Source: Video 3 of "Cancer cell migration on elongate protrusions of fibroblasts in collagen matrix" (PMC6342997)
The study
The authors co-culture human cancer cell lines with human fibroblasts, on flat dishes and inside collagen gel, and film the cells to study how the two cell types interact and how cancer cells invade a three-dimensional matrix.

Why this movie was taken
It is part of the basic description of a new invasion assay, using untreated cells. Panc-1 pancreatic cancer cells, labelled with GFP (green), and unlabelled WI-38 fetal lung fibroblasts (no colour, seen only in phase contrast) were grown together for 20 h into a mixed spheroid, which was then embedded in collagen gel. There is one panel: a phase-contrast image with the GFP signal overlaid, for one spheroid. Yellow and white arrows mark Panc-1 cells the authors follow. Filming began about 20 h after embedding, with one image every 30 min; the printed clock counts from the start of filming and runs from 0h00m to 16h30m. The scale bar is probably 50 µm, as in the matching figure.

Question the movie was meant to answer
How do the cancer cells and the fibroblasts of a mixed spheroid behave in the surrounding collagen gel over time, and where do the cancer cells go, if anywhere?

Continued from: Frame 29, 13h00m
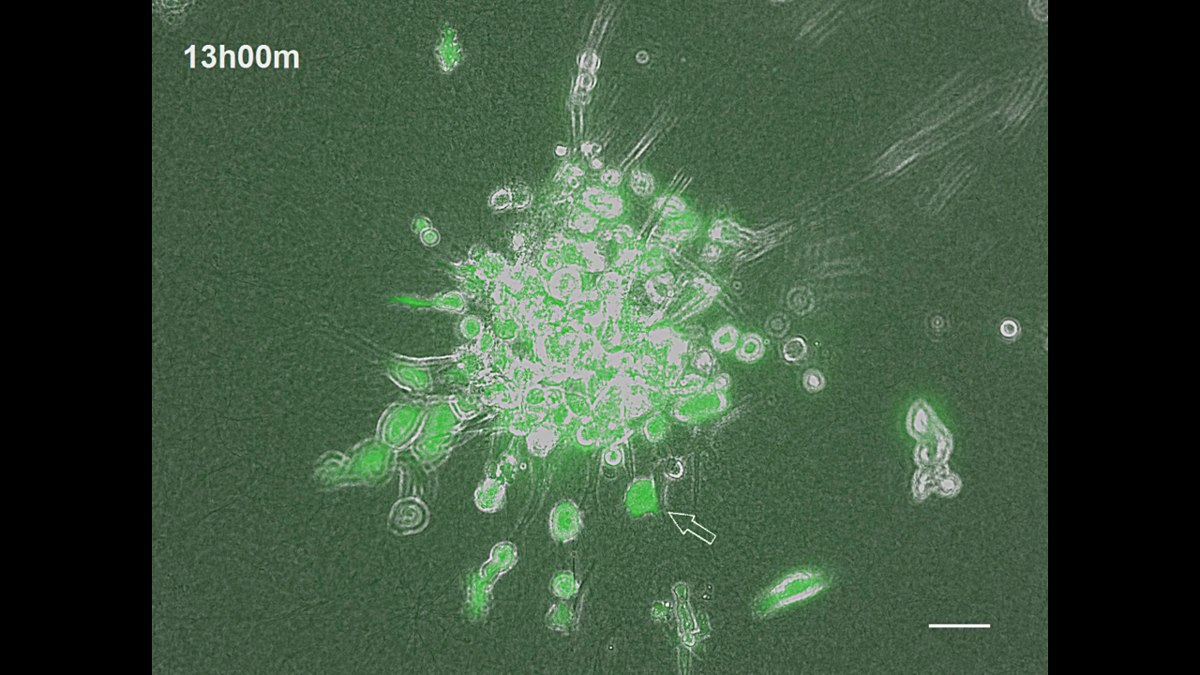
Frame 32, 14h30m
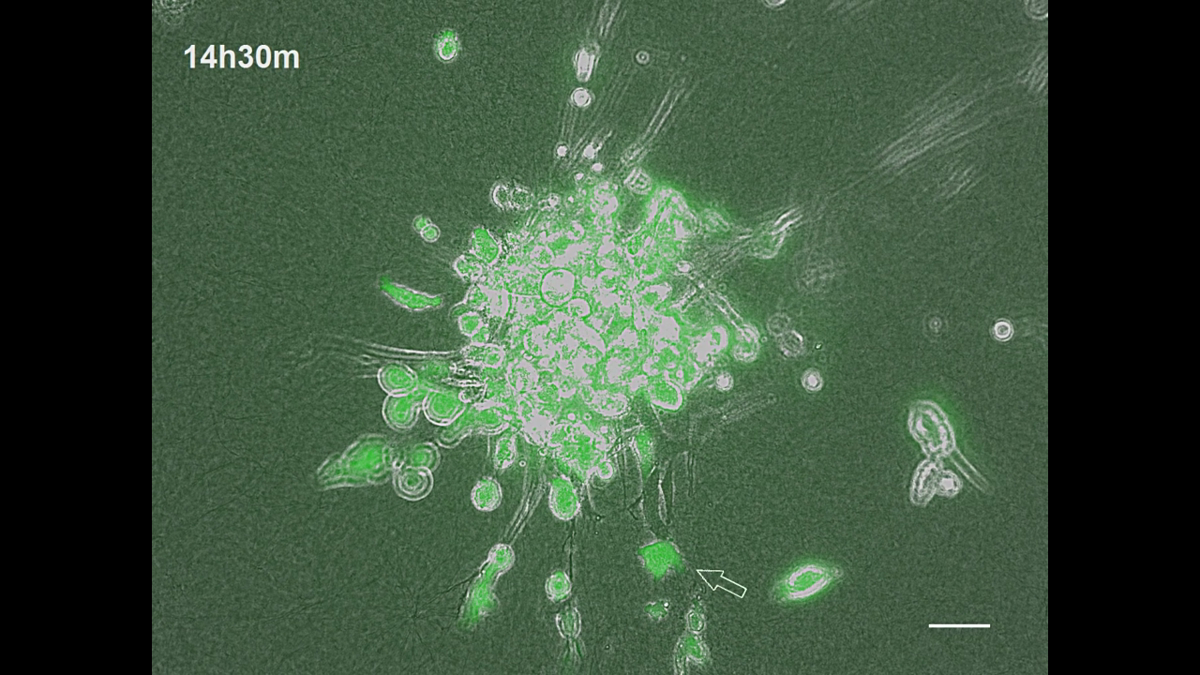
The newly arrowed Panc-1 cell is crawling out by repeatedly remodelling its edge. It spread sideways into a broad wedge by 13h30m, showed short spikes toward the spheroid at 14h00m, probably retraction fibres or stray protrusions, then became compact again. It covered roughly 50 µm in 90 min. Unlabelled processes span the gap behind it, but no clear fibroblast tip lies ahead, so the fibroblast may supply a track without pulling at the front. The cell is heading toward the stalled earlier followers.

The neighbouring Panc-1 cell on the left-hand track tapered back toward the spheroid and retreated about 20 µm, while the overtaking cell farther out elongated outward, so one route carries traffic both ways. At the lower right margin, a broad GFP-filled front appeared and then collapsed by 14h30m, but a narrower one beside unlabelled processes persisted.

The order is reversed below the left side: an unlabelled process grew out to the elongated Panc-1 cell that had sat there with little net travel, reached its rear by about 13h30m and ran along its flank by 14h30m. Here the cancer cell came first, so an elongated Panc-1 cell beside a fibroblast need not have followed it.

The left-flank Panc-1 cell that had only been probing has now drawn in its rear and separated, with no obvious leader: independent movement is possible, if modest.

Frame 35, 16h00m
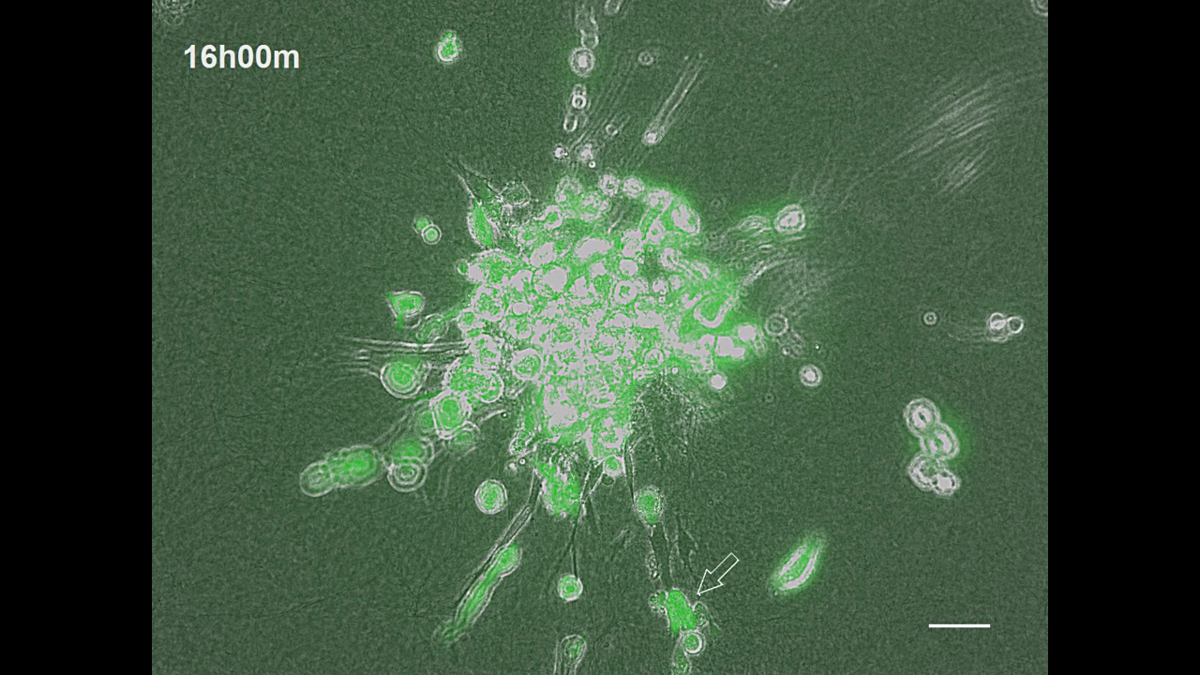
The newly arrowed Panc-1 cell has caught up with the stalled earlier followers, while another Panc-1 cell takes the ground behind it. The arrowed cell narrowed into a spindle by 15h00m, reached the irregular GFP-positive remnants, then broadened against the rounded cell ahead, covering roughly 45 µm in 90 min. The bodies touch, but contact does not show adhesion or fusion.

Behind it, the GFP-filled front that persisted at the lower right margin proved to be a cell leaving: it lengthened along the unlabelled processes, advanced some 45 µm, then pulled in its rear and rounded. Serial exits suggest a durable route, although fibroblast surface and remodelled collagen still cannot be separated. On the lower left-hand side, another Panc-1 cell stretched thin along a long unlabelled process, its rear scarcely moving.

The independent left-flank cell shortened and nearly stopped. Higher up, unlabelled processes appeared before a neighbouring Panc-1 cell elongated beside them, possibly another fibroblast-first start.

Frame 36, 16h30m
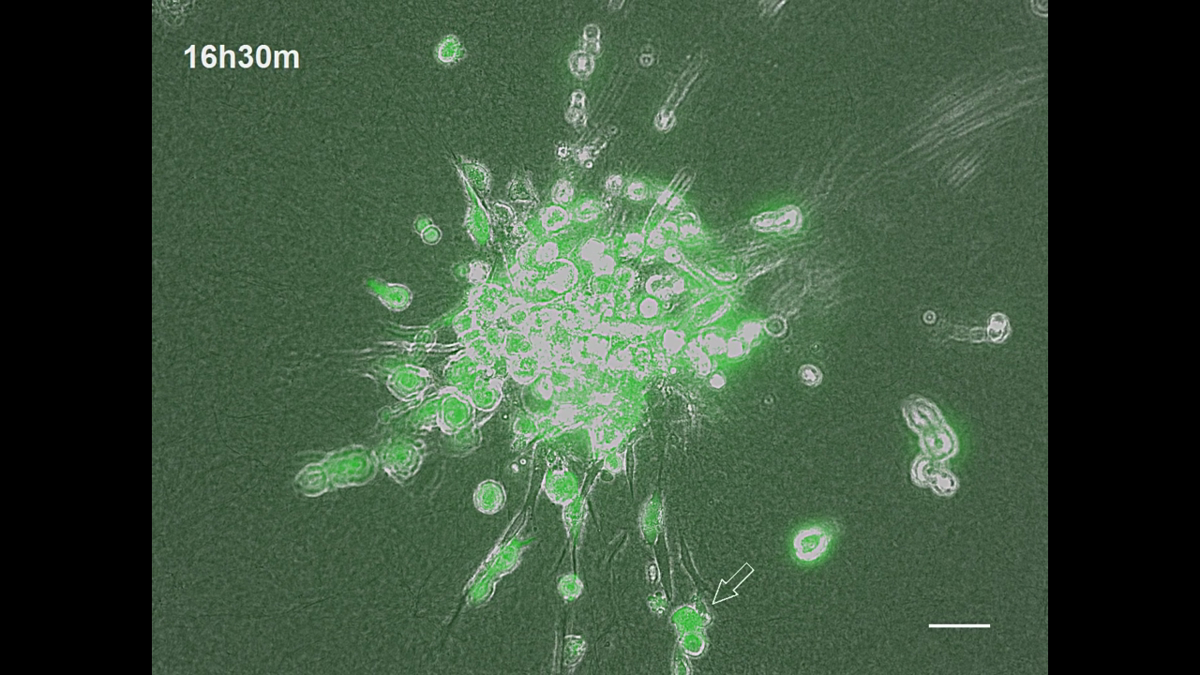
Panc-1 cells are still entering the collagen along routes already occupied by unlabelled processes. At the lower margin, the GFP-filled mass has resolved into a round cell and a neighbour tapering along a process visible at 16h00m; the round cell stays put, so a track permits departure without triggering it.

On the right-hand route, the trailing cell has re-elongated along its process. The arrowed cell advanced only about 10 µm, parting from the irregular remnant but still touching the rounded cell ahead, so its contact with the remnant was transient. On the lower left-hand side, the stretched cell pulled its front back by roughly 40 µm, leaving the thin process beyond it: a track does not secure traction.

The detached right-hand spindle rounded up, while the independent left-flank cell extended outward again. Overall, several Panc-1 exits follow fibroblasts, in intermittent, reversible steps, with modest independent movement too. Fibroblast surface and remodelled collagen remain inseparable as guides.

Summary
WI-38 fibroblasts and Panc-1 cells invade collagen as unequal partners. By 0h00m, about 20 h after embedding, thin unlabelled processes, most likely fibroblasts, already reach into the gel, while most GFP-positive Panc-1 cells remain rounded in the core. Panc-1 cells then leave along these processes: they polarise, extend a front and later pull in the rear. The first exits by 2h30m and leaves the field by 4h00m at roughly 50 µm/h. A second emerges along another fibroblast by 4h30m and, when one branch of that fibroblast retracts, carries on along a second branch still ahead of it (7h00m–7h30m). A round cell between the two tracks becomes two bodies by 4h30m, and both later follow, one on each track, each passing the cell in front. Followers move in bursts and stall by about 11h30m–13h00m. New Panc-1 cells then enter the same region, one clearing the margin by 12h30m and reaching the stalled cells by 16h00m; others follow up to 16h30m. Panc-1 cells away from clear tracks mostly change shape with little net travel. The tracks probably supply traction or a permissive path, through fibroblast surface, remodelled collagen or both.

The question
The movie answers partly. Fibroblast processes extend into the gel first, then lengthen, retract and reverse. Most Panc-1 cells stay in the spheroid; several at the lower margin move outward along existing unlabelled processes, shown best at 0h00m–2h30m, 4h30m–9h30m and 11h30m–16h30m. Some stall, retreat or move back toward the spheroid, and one left-flank cell separates with no obvious leader (14h30m). Fibroblast-first order is clear on several routes but not on all: at the lower left a process reached a Panc-1 cell already out in the gel (13h30m–14h30m). Dependence on fibroblasts is not shown: this is one spheroid without a Panc-1-only comparison, fibroblasts are identified by lacking GFP, and collagen is not imaged. In a companion movie with fibronectin-depleted fibroblasts, processes still extend but only one sustained Panc-1 exit stands out over 20 h. That points to fibroblast-made fibronectin as part of the cue, though again from one spheroid.

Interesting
1. A round Panc-1 cell at the lower margin lengthened and became two touching bodies by 4h30m; they parted by 6h30m and each entered a different track. Mitotic rounding may pause invasion, and daughters may choose routes independently. Moderate confidence in the tracking, low to moderate in division, since no nuclear marker was used. Test: use a chromatin or cell-cycle reporter and compare exit times in dividing and arrested cells.

2. Tracks may guide movement without setting direction or order: one detached cell returned roughly 75 µm beside a process (11h30m–13h00m), another Panc-1 cell probably rode a process inward (8h00m–9h30m), and trailing cells overtook leaders (8h30m–9h30m; 10h00m–11h30m). Moderate confidence. Test: track nuclei in 3D across many spheroids, with and without an imposed chemoattractant gradient.

3. When one fibroblast branch withdrew (6h00m–8h00m), the follower kept to the branch that remained, which suggests that the living process itself may be the guide. Low confidence, because collagen tracks made by fibroblasts (PMC4695876) or membrane tubules they leave behind (PMC10431708) could guide cells too. Test: label fibroblast membranes, image collagen by reflection or second-harmonic microscopy, ablate single branches ahead of a follower, and compare protease inhibition with blocking of adhesion to fibronectin.

